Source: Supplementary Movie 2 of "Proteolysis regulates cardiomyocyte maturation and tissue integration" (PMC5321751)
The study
The authors make zebrafish mutants for asb2b, a gene encoding an E3 ubiquitin ligase component that marks target proteins for breakdown by the proteasome, and ask what it does in heart muscle cells (cardiomyocytes) of the embryo.

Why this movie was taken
It is part of the basic description of heart function in the mutant. It shows the heart of an asb2b mutant embryo at 50 hours post fertilization; a companion movie shows a wild-type heart. The embryo carries Tg(myl7:gCaMP), a calcium sensor made only in cardiomyocytes and brighter when calcium rises. It was injected at the one-cell stage with a tnnt2a morpholino, which stops the heart contracting so that calcium can be imaged without movement. Spinning disk confocal, single panel. The signal is shown in false colour, apparently from purple and blue (low) through green to red (high); no colour key is given. No clock or scale bar is visible in the frames supplied, and the frame interval is not stated.

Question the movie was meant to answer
How does the calcium signal behave over time and across the heart in an asb2b mutant?

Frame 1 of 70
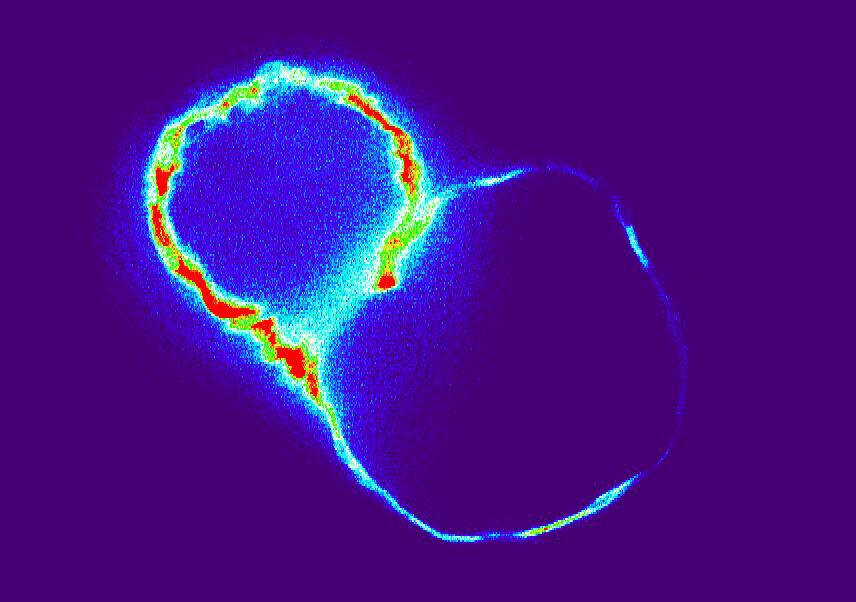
The embryonic heart is an electrically coupled tube of cardiomyocytes divided into two chambers. The thick-walled, rounder chamber is probably the ventricle, and the larger chamber with a very thin wall is probably the atrium. They join at the atrioventricular canal, where the myocardium is folded inward and the two lumens meet. In zebrafish generally, pacemaker cells at the atrial inflow start each beat. Excitation spreads through gap junctions, slows at the canal and then sweeps the ventricle. In each cell, L-type channels and the sarcoplasmic reticulum raise cytosolic calcium, and SERCA and the sodium-calcium exchanger then clear it. Without cardiac troponin T the filaments cannot respond to calcium, so the walls should stay still while gCaMP reports its cycling. The test is whether that cycle still runs, and in the right order, when Asb2b cannot mark its targets for breakdown.

In this frame, gCaMP is high around almost the whole ventricular wall and at the canal, while most of the atrium is dim apart from a few brighter stretches. This would fit a late phase of the beat, with the ventricle activated and the atrium recovering. However, a thicker wall or more sensor per cell would also brighten the ventricle, so only change over time can show calcium release.

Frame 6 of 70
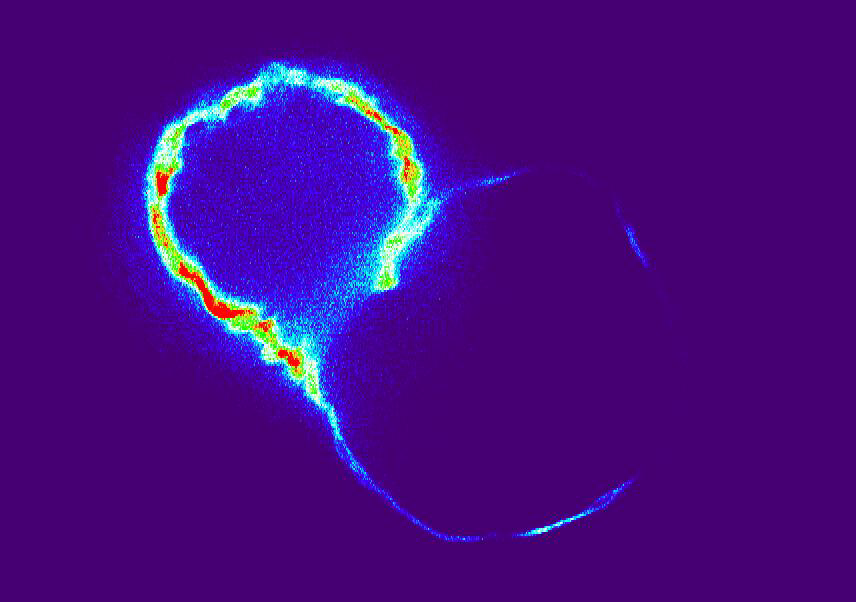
The heart is now passing from calcium release to clearance, and its chambers peak and recover in the order they would have been excited. Atrial cardiomyocytes are already losing gCaMP signal at the start and fade steadily until much of the outer atrial wall is barely detectable. The canal myocardium follows, with the tip of its inward fold dimming by frame 3. The ventricle is still building its release when the movie opens: gCaMP rises through frame 3, most clearly in the stretch opposite the canal, which starts about a quarter of its swing below peak. It then declines around most of the wall over frames 4 to 6, though patches near the canal and along the outer side remain strong.

This staggered sequence supports the late-beat reading in the first note and argues against bleaching alone, which could not brighten the ventricle at first. SERCA and the sodium-calcium exchanger are probably removing the calcium, so clearance still works in this mutant; whether its rate is normal needs the wild-type comparison. The walls keep their shape, so these changes are not caused by contraction.

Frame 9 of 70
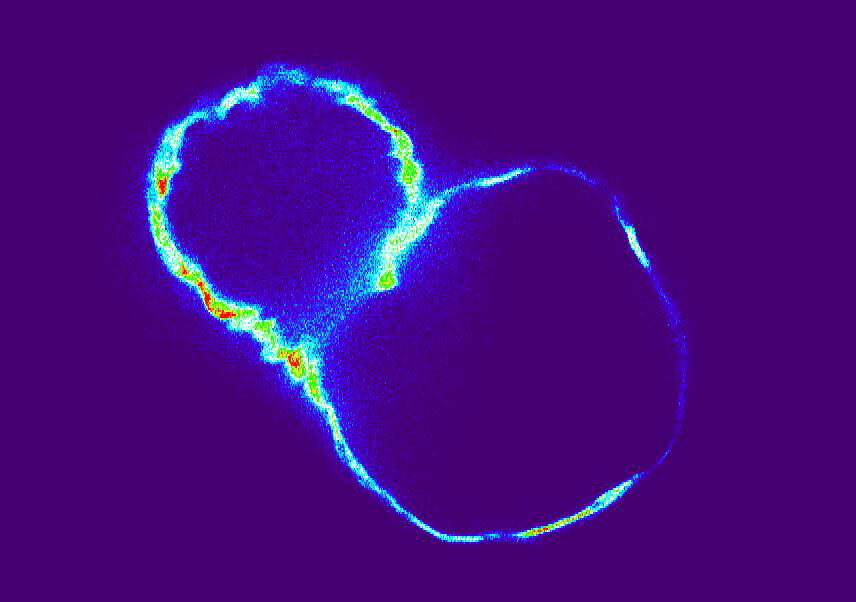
The mutant heart starts a new beat in the chamber called the atrium, while the ventricle is still clearing calcium from the last one. Cardiomyocytes in the outer atrial wall, far from the canal, lead: one short patch on the side of the canal fold brightens by frame 7, and most of that nearly undetectable wall is visible by frame 8, together with the wall between the patch and the fold. The longer wall running to the opposite side of the canal brightens clearly only by frame 9, when the tip of the canal's inward fold also starts to rise. This order supports the chamber identities and fits excitation spreading from the inflow side through gap junctions, opening L-type channels cell by cell, although no pacemaker site can be picked out.

Ventricular gCaMP keeps falling throughout, so the impulse has probably not yet crossed the slow canal. The atrial rebound rules out bleaching as the cause of its earlier fade. Loss of Asb2b therefore does not prevent atrial calcium release; whether the ventricle follows is still to be seen.

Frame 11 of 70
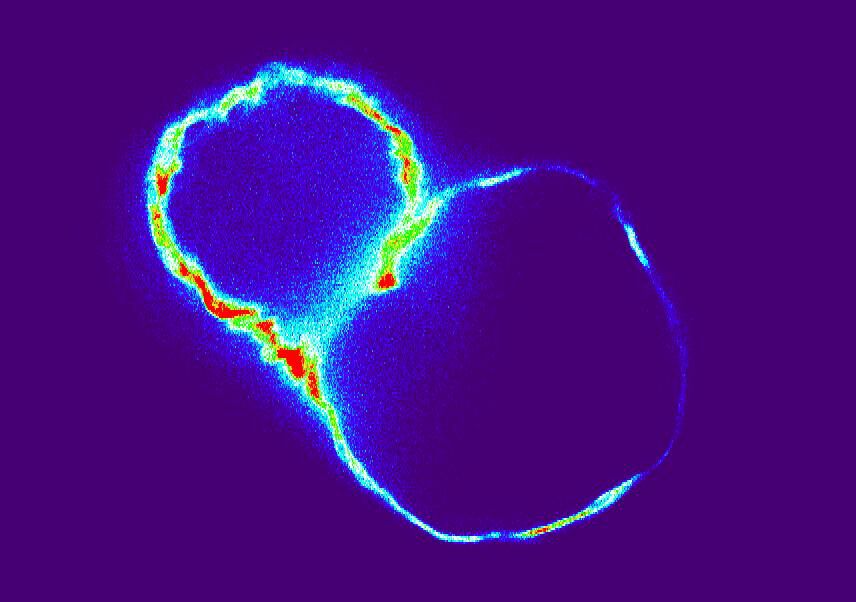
The impulse has now crossed the atrioventricular canal, and the mutant ventricle answers the atrial beat. Canal cardiomyocytes lead: gCaMP climbs sharply in frame 10 at the tip of the inward fold and in the facing wall, while most of the ventricle barely changes. The haze spanning the gap rises too, probably from canal myocardium just out of focus. By frame 11 most of the ventricular wall has brightened, including the side far from the canal, with the stretch opposite the canal still weakest. This fits slow conduction through the canal followed by fast spread through the ventricle, though the sampling is too coarse to trace a wavefront there.

The atrium has stopped rising, and its brightest stretch has begun to dim after frame 10, so its calcium release is probably ending. Atrial-to-ventricular coupling therefore works without Asb2b for this beat. The ventricle fired before its previous signal had fully faded, but only the wild type can show whether that is abnormal.

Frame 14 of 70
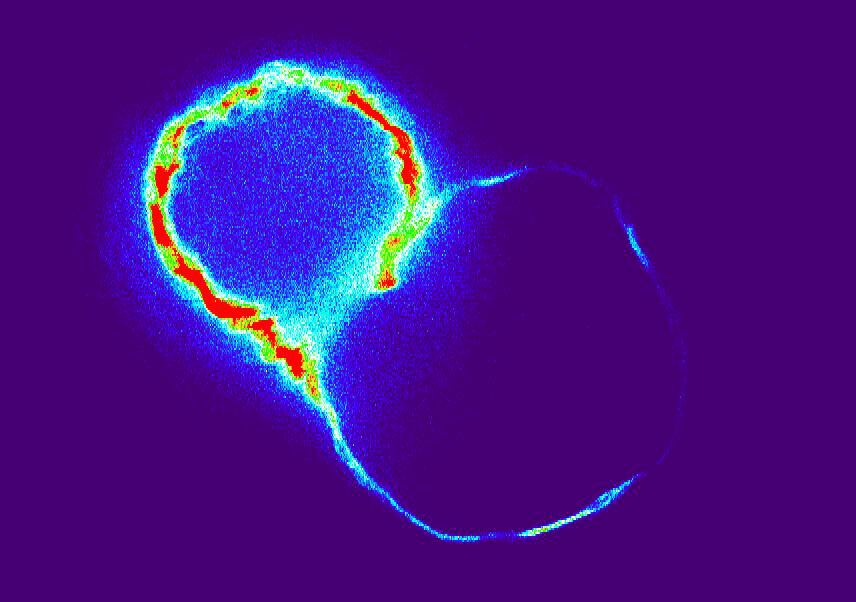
The mutant ventricle is now completing its calcium release while the atrium recovers, so the chambers are again in opposite phases of the beat. Ventricular gCaMP climbs all around the wall through frame 13, including the stretch opposite the canal, which remains the weakest, and then nearly levels off by frame 14. The diffuse signal over the lumen rises with it, probably from ventricular wall above and below the focal plane, suggesting that the whole chamber takes part. The broad peak fits sustained L-type entry plus sarcoplasmic reticulum release, although slow sensor kinetics would also round it, and the strongest stretches may be at the top of the display scale, hiding any further rise.

Atrial cardiomyocytes clear calcium steadily, and their outer wall is again almost undetectable. The tip of the canal fold stops rising and dims slightly by frame 14. The opening pattern returned at frame 12, with the ventricle still rising and the atrium part-way through its fade, suggesting a cycle of about 11 frames, which the next beat can test.

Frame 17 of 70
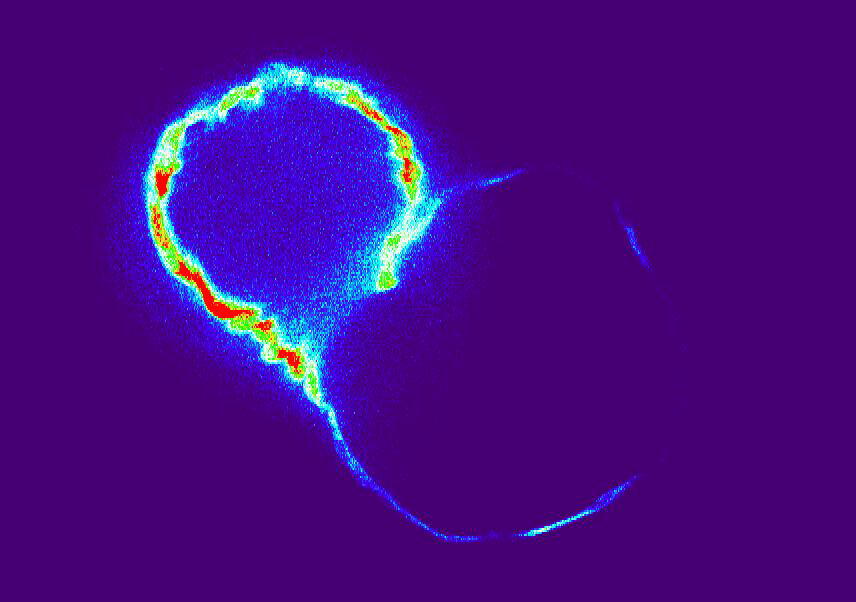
The whole mutant heart is now in the recovery phase: ventricular cardiomyocytes have ended their calcium release and joined the atrium in clearing it. Ventricular gCaMP holds near its peak through frame 15, with only a slight loss, then falls around the whole wall in frames 16 and 17. The tip of the canal fold runs ahead, having lost about half of its rise by frame 16, while the ventricle has lost nearer a third. The outer atrial wall drops out of detection, and no atrial stretch yet shows a new beat.

The ventricle falls at roughly two-thirds of the speed at which it rose over frames 10 to 14, as expected if channels open quickly while SERCA and the sodium-calcium exchanger remove calcium more slowly; slow release of calcium by the sensor could add to the lag. The patches that stay strongest, near the canal and along the outer side, are those that lasted longest in the previous beat, so they probably reflect fixed differences in wall thickness or sensor amount. This repeat of the earlier decline supports a regular rhythm.

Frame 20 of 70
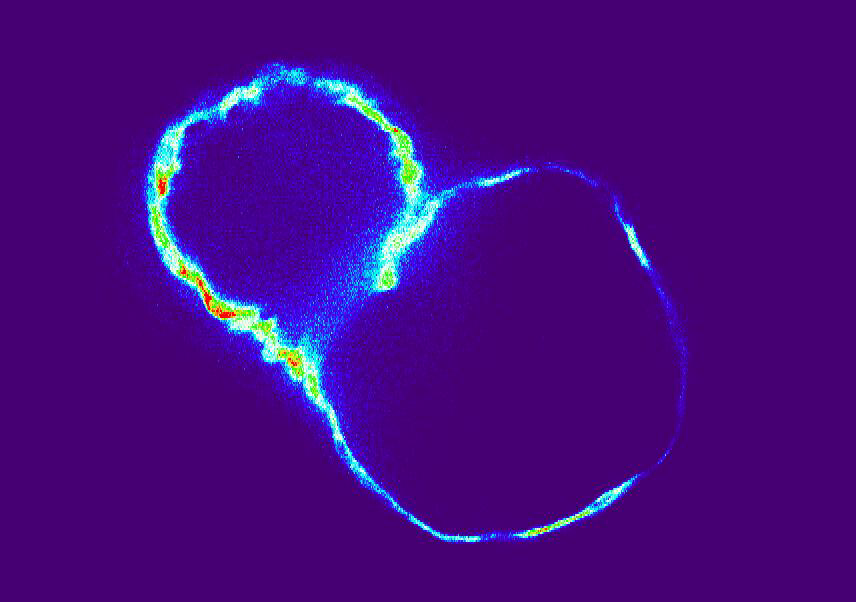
The mutant atrium starts another beat while the ventricle is still clearing calcium, so the heart repeats its earlier sequence. Atrial cardiomyocytes stay dim through frame 18. By frame 19 the outer wall far from the canal reappears, its short bright patch on the side of the canal fold rising most, while the opposite wall running to the canal barely changes. By frame 20 that wall has brightened too, and the fold begins to rise. The outer wall leading again suggests a stable pacemaker on the inflow side, probably outside this optical plane.

Frames 19 and 20 resemble frames 8 and 9, which supports a cycle of about 11 frames. Ventricular gCaMP keeps falling, more slowly by frame 20, and has not levelled off. The next impulse may therefore again reach the ventricle before clearance is complete, though slow sensor decay could exaggerate the overlap.

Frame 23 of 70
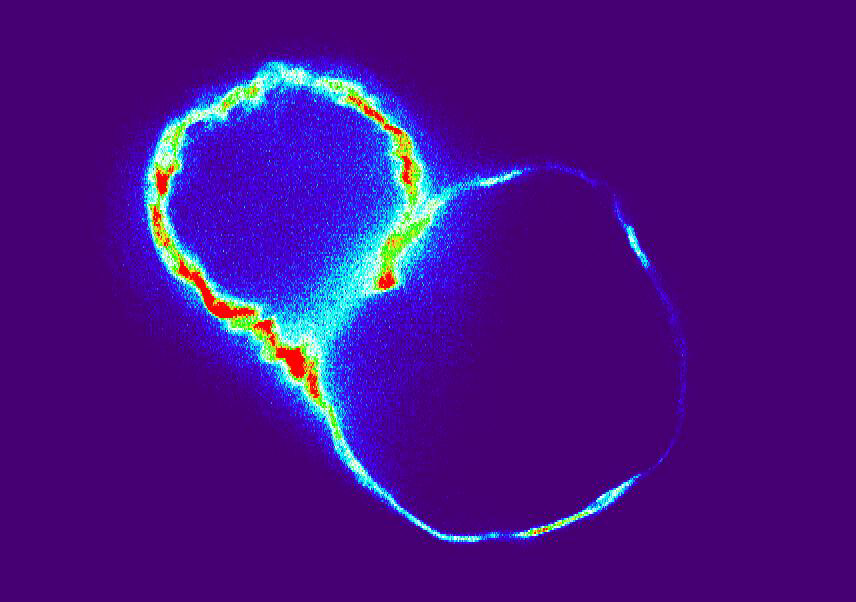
The mutant atrium's second impulse crosses the canal and the ventricle fires again, so two successive beats have now conducted one-to-one without Asb2b. Canal cardiomyocytes lead, as before: by frame 21 gCaMP rises at the tip of the fold, in the facing wall and in the haze between them, while most of the ventricle is essentially unchanged. Atrial signal is near its peak then and declines by frame 23.

In frame 22 the ventricular rise is clearest in stretches nearest the canal and modest elsewhere; by frame 23 the whole wall is brighter, with the stretch opposite the canal still weakest. This gives weak evidence for spread away from the canal, which the first beat was too coarsely sampled to show, although differences in wall thickness could mimic it.

Canal activation in frames 10 and 21 supports a cycle of about 11 frames. The ventricle again fired before its signal had fully cleared, so the overlap is reproducible. The companion wild-type heart shows it too, with the ventricle still dimming when the next impulse arrives, so the overlap alone is not a sign of Asb2b loss.

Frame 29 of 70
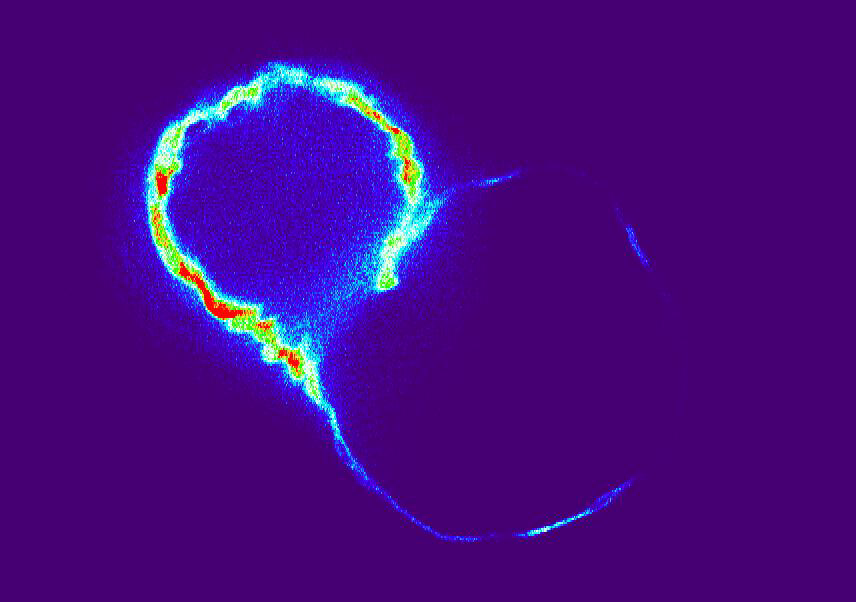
The mutant heart completes its second fully recorded ventricular calcium transient and returns to shared recovery. Ventricular cardiomyocytes raise gCaMP further through frame 25, hold near that level in frame 26, then dim around the whole wall over frames 27 to 29. The lumen haze follows the same course, so myocardium outside the focal plane is probably cycling too.

The canal leads recovery as well as activation: the tip of its fold is already dimming by frame 25, while the ventricle is still at or near its peak. This fits regions running similar release-and-clearance cycles offset by conduction delay. Canal transients need not be shorter to explain it, since the fold began its rise before the ventricle did. Atrial cardiomyocytes fade throughout, and much of their outer wall is undetectable by frame 28.

No new atrial beat is visible by frame 29, which matches the dim phase at frame 18 and keeps the roughly 11-frame cycle intact. If the rhythm is regular, the outer atrial wall should brighten next, at about frame 30.

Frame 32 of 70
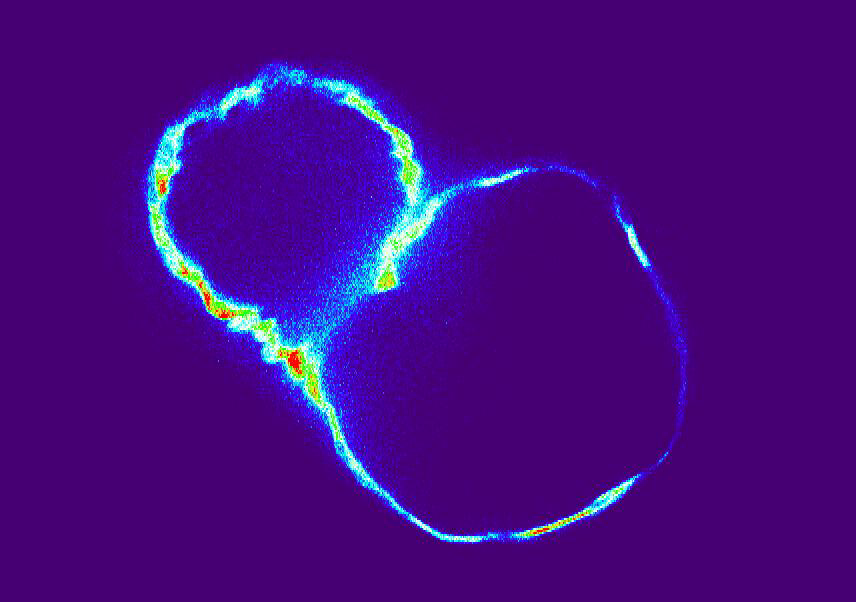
The mutant atrium fires its third recorded beat on schedule, and the impulse has reached the canal while the ventricle is still clearing calcium. The short patch of outer atrial wall on the canal-fold side leads again in frame 30, while the opposite wall, although brighter at rest, has not yet risen. That makes a real timing difference more likely than extra sensor in the patch, and supports excitation entering from that side. By frame 31 the whole atrial wall has risen.

The fold now shows direction: its atrial base brightens in frame 31 and its tip clearly only in frame 32, with the facing canal wall and the haze between them. Just beyond, ventricular cardiomyocytes keep dimming, so the activated region ends sharply at the canal, as slow conduction there would predict.

Canal activation in frames 10, 21 and 32 fixes the rhythm at about 11 frames, so pacemaking is regular without Asb2b. The ventricle should fire next, again before full clearance.

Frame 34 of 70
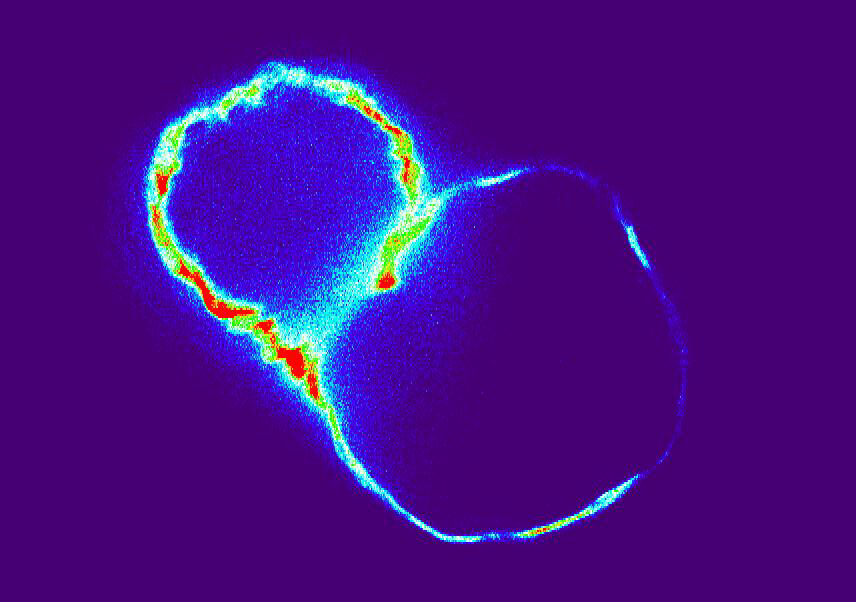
The mutant ventricle fires as predicted, so a third consecutive beat has conducted one-to-one from atrium to ventricle without Asb2b. In frame 33 gCaMP climbs at the fold tip, in the facing canal wall and in the ventricular stretches beside them; the stretch continuous with the facing wall has made about a third of its rise, and the wall farther from the canal roughly half as much. By frame 34 the whole ventricle has risen, along with the haze over its lumen, and the stretch opposite the canal is still weakest.

This repeats the near-to-far order of frames 22 and 23, which strengthens the case for excitation leaving the canal and spreading through ventricular gap junctions. Much of the outer side was already fairly bright yet rose mainly a frame later, so wall thickness alone is a less likely explanation, though the delay across the ventricle is less than one frame.

The fold changes little after frame 33, so canal release is probably nearing its peak while the ventricle's is still building. Atrial cardiomyocytes are already clearing calcium, most visibly in the short outer patch that led this beat.

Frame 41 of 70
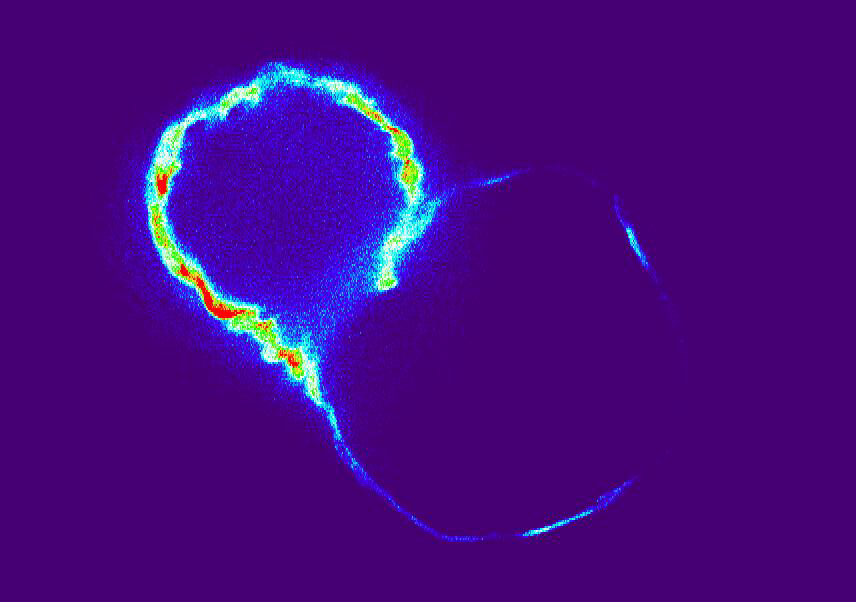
The mutant heart completes its third recorded ventricular calcium transient, and the atrium begins a fourth beat on time. Ventricular gCaMP builds around the whole wall to a broad peak at about frames 36 to 37, then is clearly falling by frame 39 and keeps falling through frame 41. The canal again recovers first: the tip of its fold is dimming by frame 37, with the ventricle still near peak. This offset has now repeated, so it probably reflects the order of activation.

Atrial cardiomyocytes clear calcium through frame 40, when most of the outer wall is undetectable. In frame 41 the short outer patch on the canal-fold side brightens, while the opposite wall is still dim. That patch also led in frames 19 and 30, so the entry route and the 11-frame rhythm both look fixed, as expected from one dominant pacemaker. The ventricle still holds considerable signal as this beat begins, so the overlap persists.

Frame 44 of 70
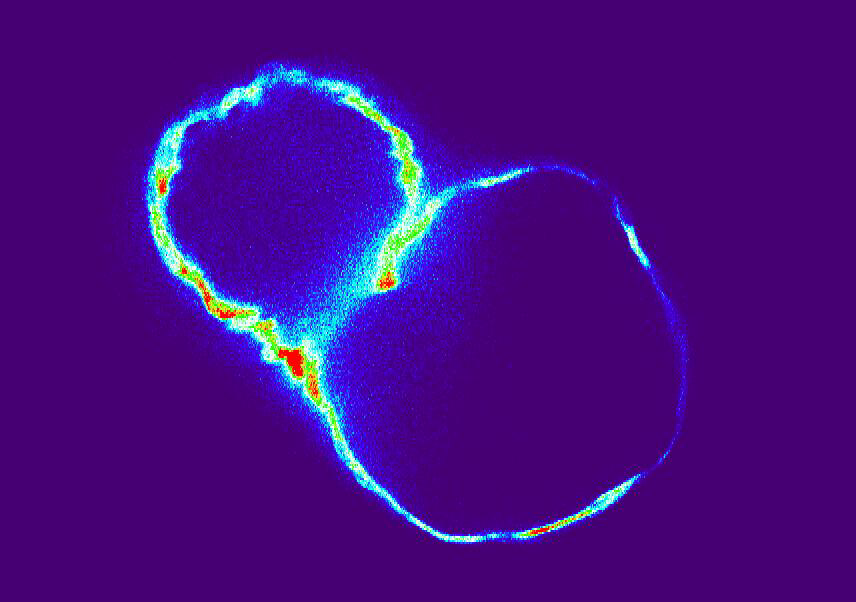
The mutant atrium's fourth recorded beat has spread through the chamber and entered the canal, while the ventricle has barely begun to respond. Atrial cardiomyocytes around the whole wall raise gCaMP by frame 42, when the base of the fold is just starting to rise and its tip is still at its low point. The canal now shows direction on both sides. By frame 43 the base of the fold and the atrial end of the facing wall have passed half of their rise, while the fold tip and the ventricular end of the facing wall have made only about a third; in frame 44 the tip and the ventricular end climb sharply, along with the haze between them. This fits slow cell-to-cell conduction toward the ventricle.

Most ventricular cardiomyocytes dim through frame 43 and then level off, with at most a slight rise near the canal. By the equivalent frames 11 and 33 the ventricle had risen further, so the cycle is probably slightly longer than the 11 frames I gave, though a small lengthening of canal delay could look the same.

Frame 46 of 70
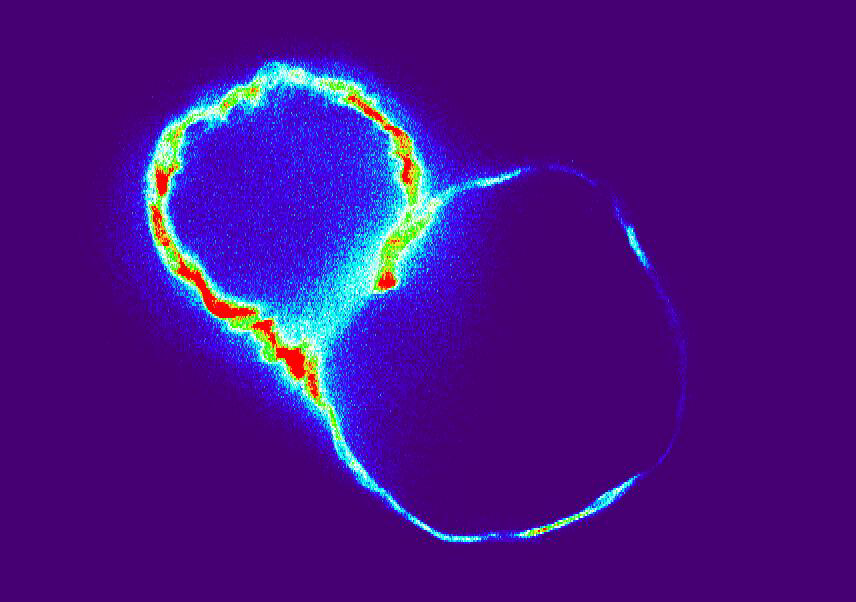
The mutant ventricle fires for the fourth time, so every recorded atrial beat with time to conduct has produced a ventricular one without Asb2b. The near-to-far order returns, though less sharply. In frame 45 gCaMP rises around the whole ventricle, but the stretch next to the facing canal wall is furthest along, at roughly half of its rise, with the stretch beside the fold close behind; the wall opposite the canal has made only about a third. By frame 46 all of it has climbed further, with the haze over the lumen. Seeing this order in successive beats makes spread away from the canal the likelier reading, with a delay of less than one frame.

The fold tip gains little after frame 45, so canal release is probably nearing its peak. Atrial cardiomyocytes are already clearing calcium, including the leading patch.

Fold base, fold tip, near ventricle and far ventricle each follow the third beat by 12 frames. Conduction from canal to ventricle has therefore not visibly slowed, and a cycle slightly over 11 frames fits, although a small added delay at entry to the canal cannot be excluded.

